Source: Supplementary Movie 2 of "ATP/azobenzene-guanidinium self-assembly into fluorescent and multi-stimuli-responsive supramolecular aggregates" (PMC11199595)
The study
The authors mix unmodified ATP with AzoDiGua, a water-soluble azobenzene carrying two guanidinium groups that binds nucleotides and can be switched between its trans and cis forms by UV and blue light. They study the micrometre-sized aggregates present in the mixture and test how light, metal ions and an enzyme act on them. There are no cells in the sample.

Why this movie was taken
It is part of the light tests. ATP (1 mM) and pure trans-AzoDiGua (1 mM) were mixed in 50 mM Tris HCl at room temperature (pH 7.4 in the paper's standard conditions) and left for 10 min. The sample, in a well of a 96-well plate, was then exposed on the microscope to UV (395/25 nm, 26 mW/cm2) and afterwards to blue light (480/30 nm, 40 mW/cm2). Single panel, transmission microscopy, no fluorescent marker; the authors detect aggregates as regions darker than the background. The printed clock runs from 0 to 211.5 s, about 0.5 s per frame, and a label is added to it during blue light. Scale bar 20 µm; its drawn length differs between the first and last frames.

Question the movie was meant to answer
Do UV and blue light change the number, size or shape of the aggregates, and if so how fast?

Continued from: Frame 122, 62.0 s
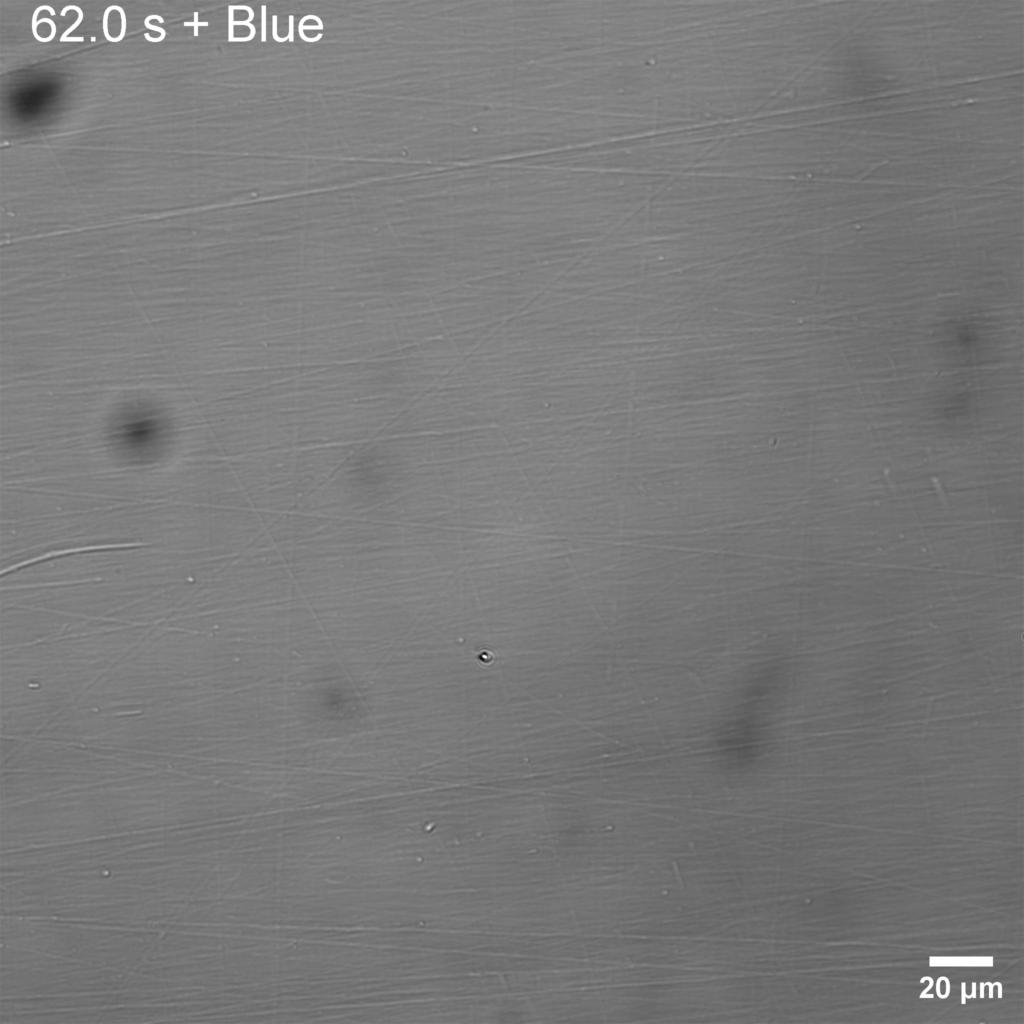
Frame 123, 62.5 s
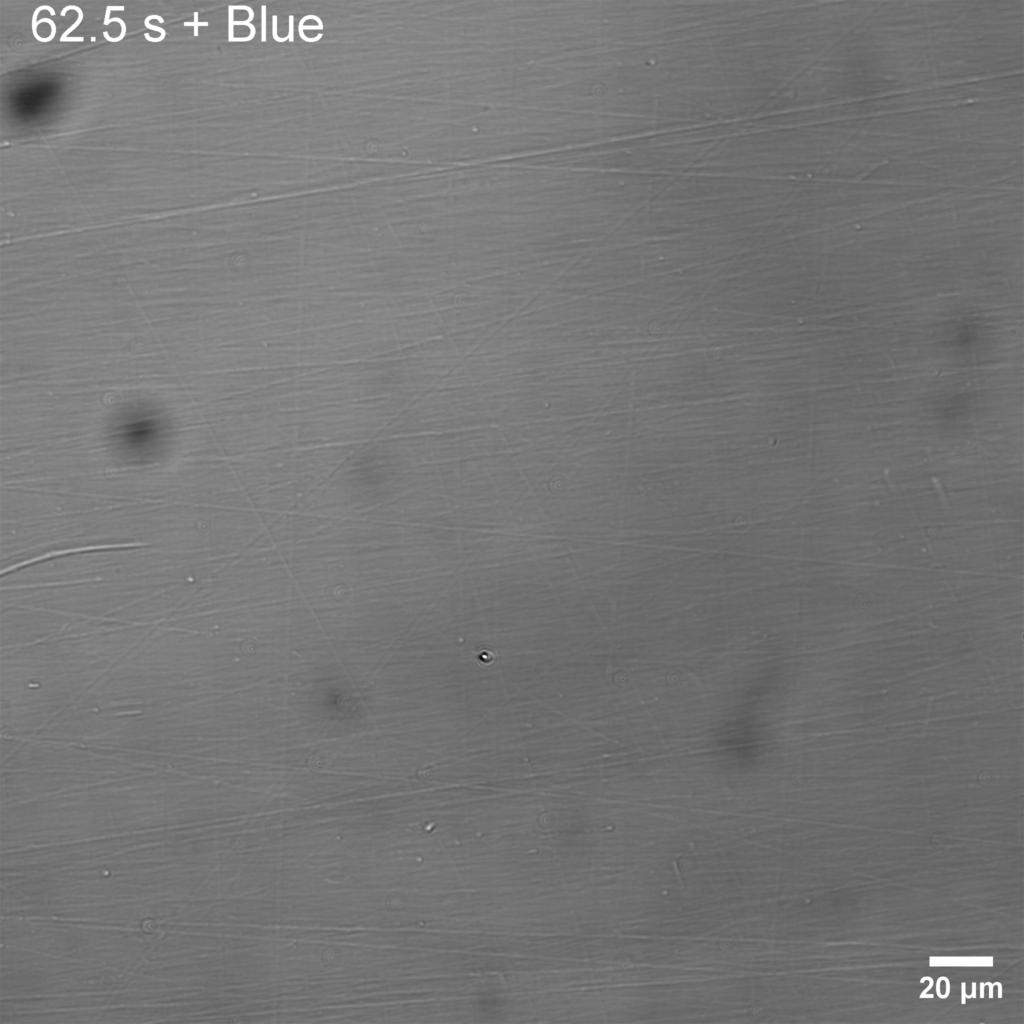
The ATP-AzoDiGua mixture may be showing its first signs of reassembly under blue light. A dozen or more faint, ringed bodies now lie scattered across the field where 0.5 s earlier there were almost none. Their rings suggest small particles out of the focal plane, so they are probably new aggregates forming in solution above the well bottom, and their true size cannot be read. They are very faint, so later growth is needed to confirm this.

If they are aggregates, blue light has probably already returned enough AzoDiGua to trans to exceed the solubility limit at many points. Partial conversion could suffice: in droplets of DNA with another cationic azobenzene, blue light reverses only part of the cis form, yet the droplets reassemble (PMC10169843). Small molecules diffuse micrometres within a fraction of a second, so 0.5 s is plausible, although the clock may not be continuous. The field also darkens unevenly, and the edge of the dimmer region has advanced by roughly 45 µm since the previous frame. A simple lamp change would not be expected to move across the field like this, so fine particles forming and scattering light, sooner in some places than others, are the more likely cause.

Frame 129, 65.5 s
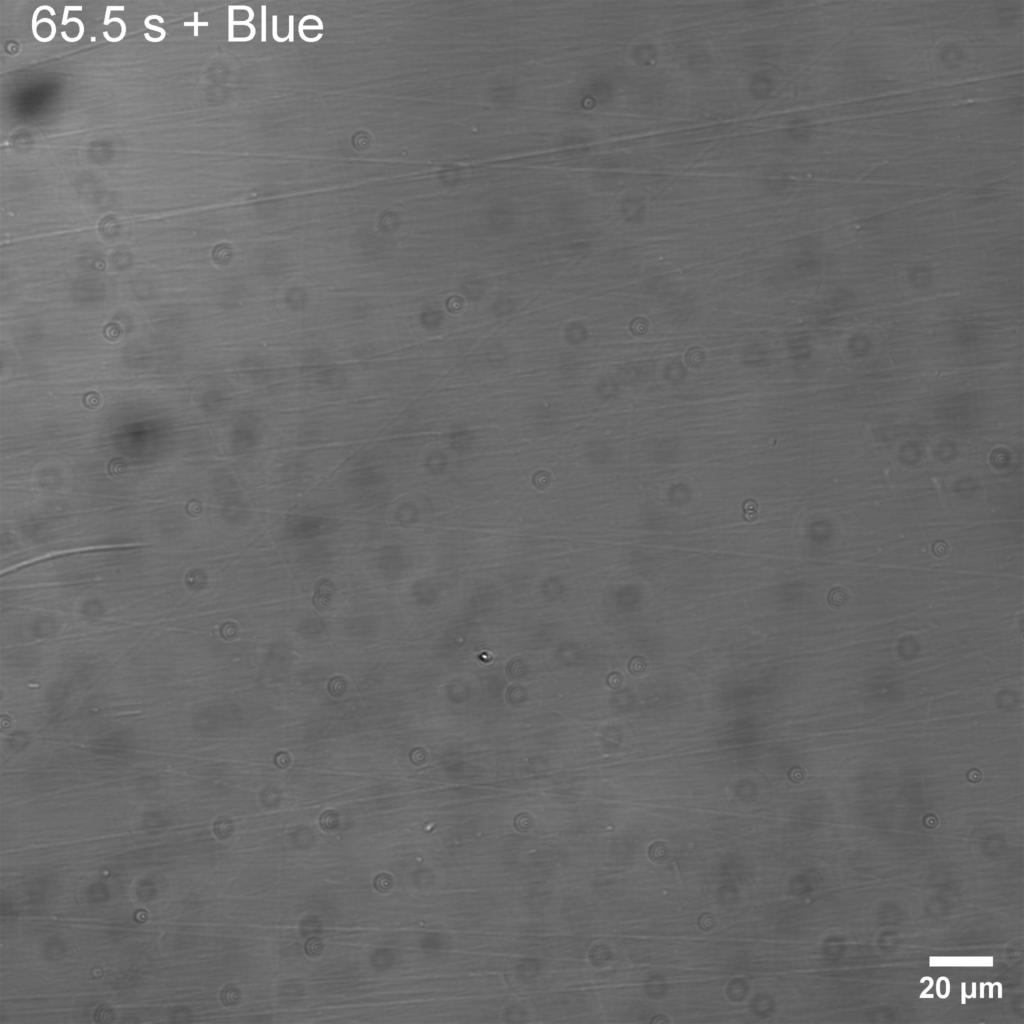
ATP and AzoDiGua are reassembling under blue light. The faint bodies I only suspected at 62.5 s have multiplied from a dozen or more to roughly two hundred within 3 s, and many of the early ones have gained contrast, which confirms them as new aggregates. Blue light has probably returned enough AzoDiGua to trans to supersaturate the mixture, so many nuclei form and grow from nearby dissolved molecules.

The new bodies appear all over the field rather than at the old cluster sites, and their different ring patterns place them at several depths. This suggests nucleation throughout the solution, not regrowth from residue on the well bottom. Most are single and rounded, with only a few close pairs, so clustering probably comes later, through collisions and settling. Individual bodies can be followed as they drift by up to a few micrometres, so they are suspended, not stuck.

The field keeps darkening as they accumulate, and the dim region has spread over nearly the whole field, which favours light scattering by suspended aggregates, though a lamp contribution remains possible. Defocus hides their true size.

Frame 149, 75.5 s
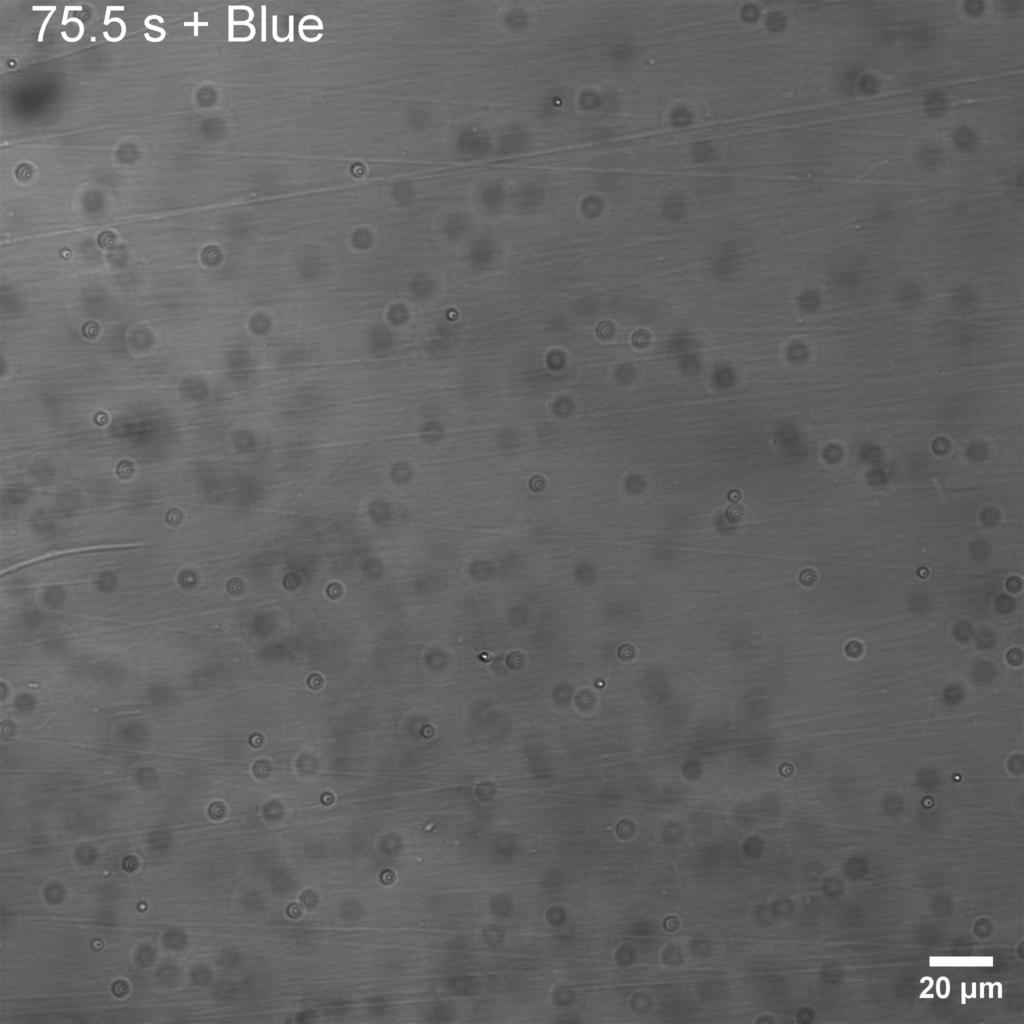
The reassembling ATP-AzoDiGua bodies are now mainly growing and probably sinking, after the burst of nucleation. Over these 10 s most become darker against the background, while their number rises several times more slowly than in the first 3 s. Growth probably draws trans-AzoDiGua and ATP from solution, lowering supersaturation until few new nuclei form, although blue light may still be supplying trans.

Several bodies change gradually from broad rings to compact, sharp spots while the scratches on the well bottom stay in focus. This fits sedimentation of a phase denser than the buffer, not shrinkage. The sharpest spots give the first usable size, about 3-4 µm by the current bar.

Tracked bodies shift by about 2-10 µm, some neighbours together and others differently, suggesting weak flow plus Brownian motion. They remain mostly single and rounded, and I see no clear fusion. One close pair draws apart, so its members had not stuck. The original branched clusters have therefore not returned, probably because collisions and settling need longer.

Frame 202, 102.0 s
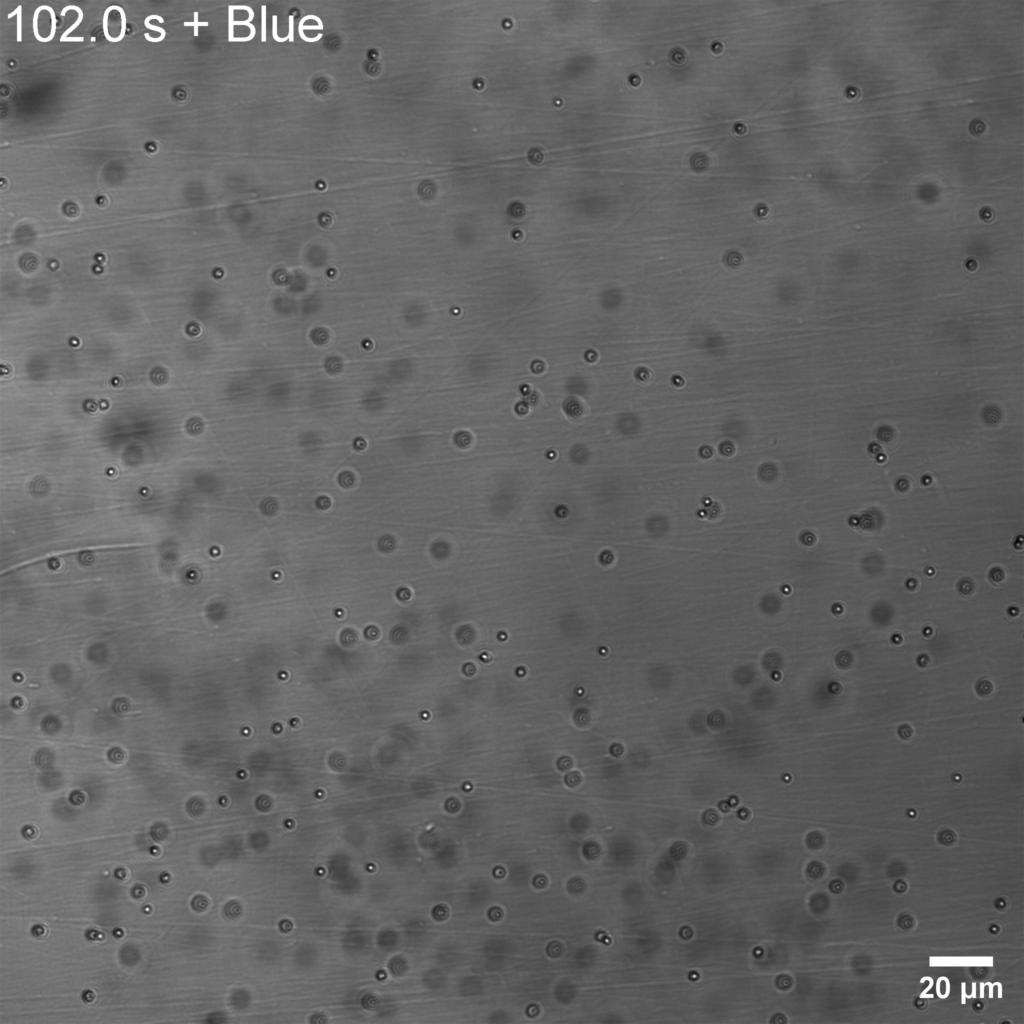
The new ATP-AzoDiGua bodies are now settling onto the well bottom faster than they are visibly changing in other ways. Compact, sharp bodies increase severalfold over these 26.5 s, and followed individuals pass from wide rings to sharp spots. Several drift by micrometres while blurred, then stay almost fixed for 10 s or more once sharp, so they have probably landed and stuck. Most suspended bodies drift the same way, toward the left edge at about 1 µm/s, so a weak flow carries them. This strengthens my sedimentation reading. A 3 µm body about 10% denser than water would fall roughly 0.5 µm/s, a plausible rate here.

Bodies still arriving from above can raise the count without new nucleation, and focusing also darkens them, so part of the growth I inferred at 75.5 s may have been focus. Landed bodies are about 3-4 µm and show no obvious further growth, suggesting that most of the available trans-AzoDiGua has been used.

Some now lie in pairs or small groups, but most remain single, and none visibly fuse. Assembly has therefore recovered well ahead of clustering, which probably needs more settling and contact.

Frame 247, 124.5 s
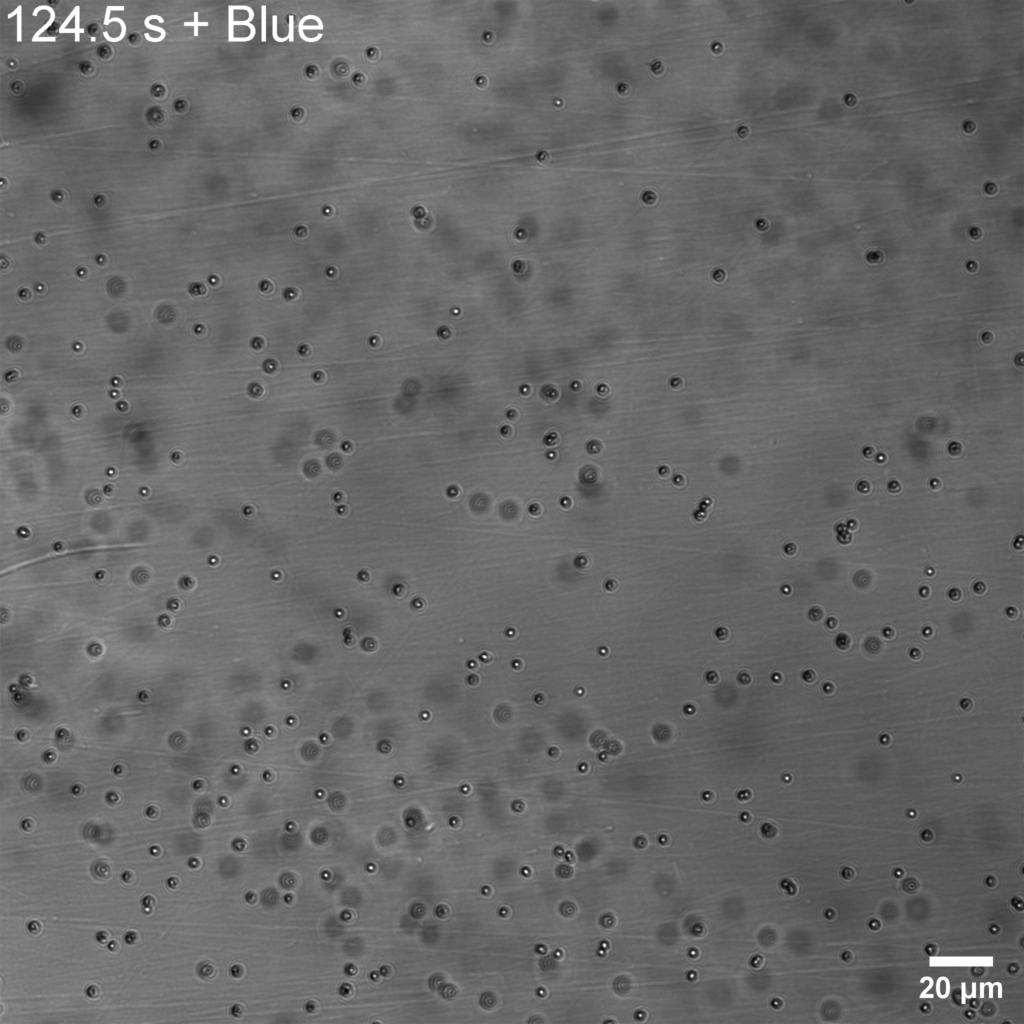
The re-formed ATP-AzoDiGua bodies keep raining onto the well bottom, and the first small clusters are appearing. Sharp bodies increase markedly over these 22.5 s, while wide blurs continue to arrive from above, so sedimentation probably accounts for most of the rise. Followed bodies sharpen from rings to spots as they drift, and many then stop. One correction: sharp does not always mean landed, since one sharp body slides about 8 µm before fixing in place by about 113 s, so some probably travel just above the surface first.

Bodies already stuck at 102 s show no clear growth, as expected if little excess trans-AzoDiGua remains in solution. A neighbouring group right of centre becomes a touching row of three, and a nearby compact clump holds about four. Their members stay distinct, so contact can again bring adhesion without visible fusion, as in the original clusters. Close approach is not enough, however: beside the row, two sharp bodies that seem to touch at about 113 s draw apart to about 6 µm. Landing and crowding probably limit clustering, and most bodies are still single.

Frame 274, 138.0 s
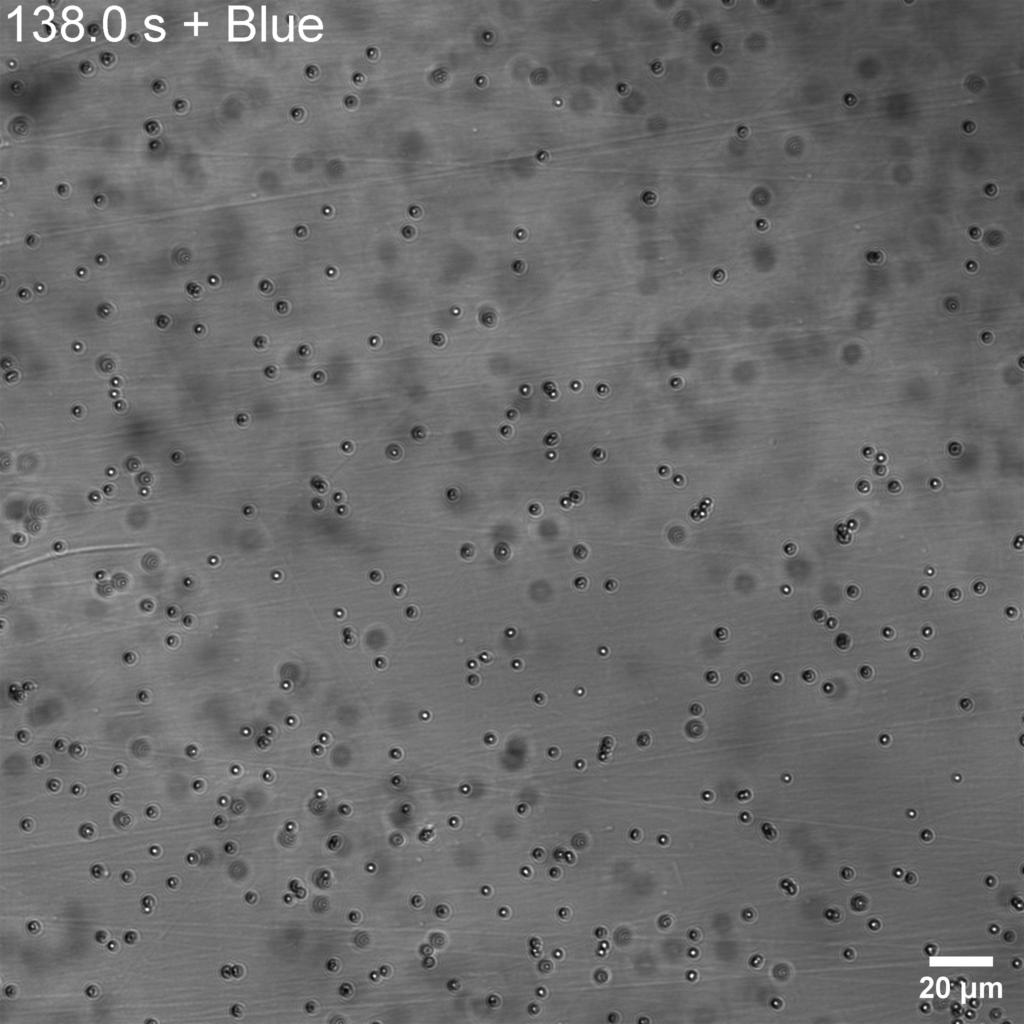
The re-formed ATP-AzoDiGua bodies are still settling, and small clusters now grow mainly as new arrivals land beside bodies already stuck. Just left of centre, three blurred bodies drift about 14 µm together as they sharpen; two end up touching and the third stops close by, next to a stationary pair. Low in the field, a drifting ring reaches a landed body 6 µm away to form a pair, and two others join a third in a short row.

Random diffusion should move 2-3 µm spheres only about 3 µm in 13.5 s, so weak flow, perhaps convection, probably carries them together before adhesion holds them. Not every close approach becomes contact: a pair overlapping at different depths separates to about 6 µm as both come into focus.

The row of three and compact clump seen earlier keep their outlines, with no fusion or clear growth. Fresh blurs, especially in the upper field, show that sedimentation is unfinished.

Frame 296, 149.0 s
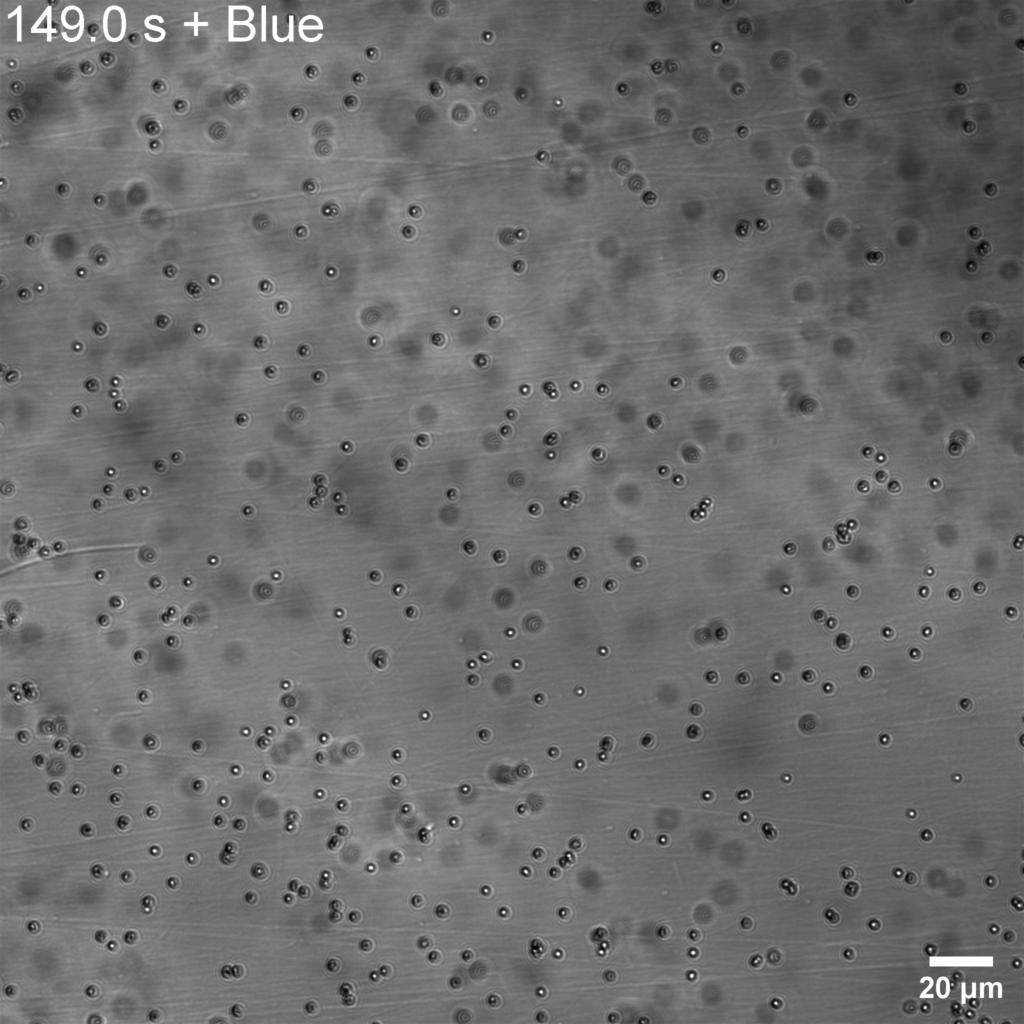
The re-formed ATP-AzoDiGua bodies keep settling, and clusters are still built by adhesion of late arrivals. At the left edge, three blurred bodies drift about 10 µm across the field as they sharpen and gather around a stationary one, making a loose chain of about five. Left of centre, an overlapping pair resolves within about 2 s into separate members that touch a neighbour in a row of three, then holds still.

Contact in projection is not adhesion, however. Up and to the left of centre, what looked like one body proves to be two at different depths: one stops, while the other drifts about 13 µm further before sharpening. This is separation of overlapping bodies, not division.

Drift differs by region. Most suspended bodies still move toward the left edge, those at the lower right included, at up to about 1 µm/s, but in the lower left many of the moving ones now go the opposite way, which favours slow convection over a uniform stream. The older row and clump show no fusion or growth. Many fresh blurs above the upper field mean supply continues there, while the lower right is nearly cleared of suspended bodies.

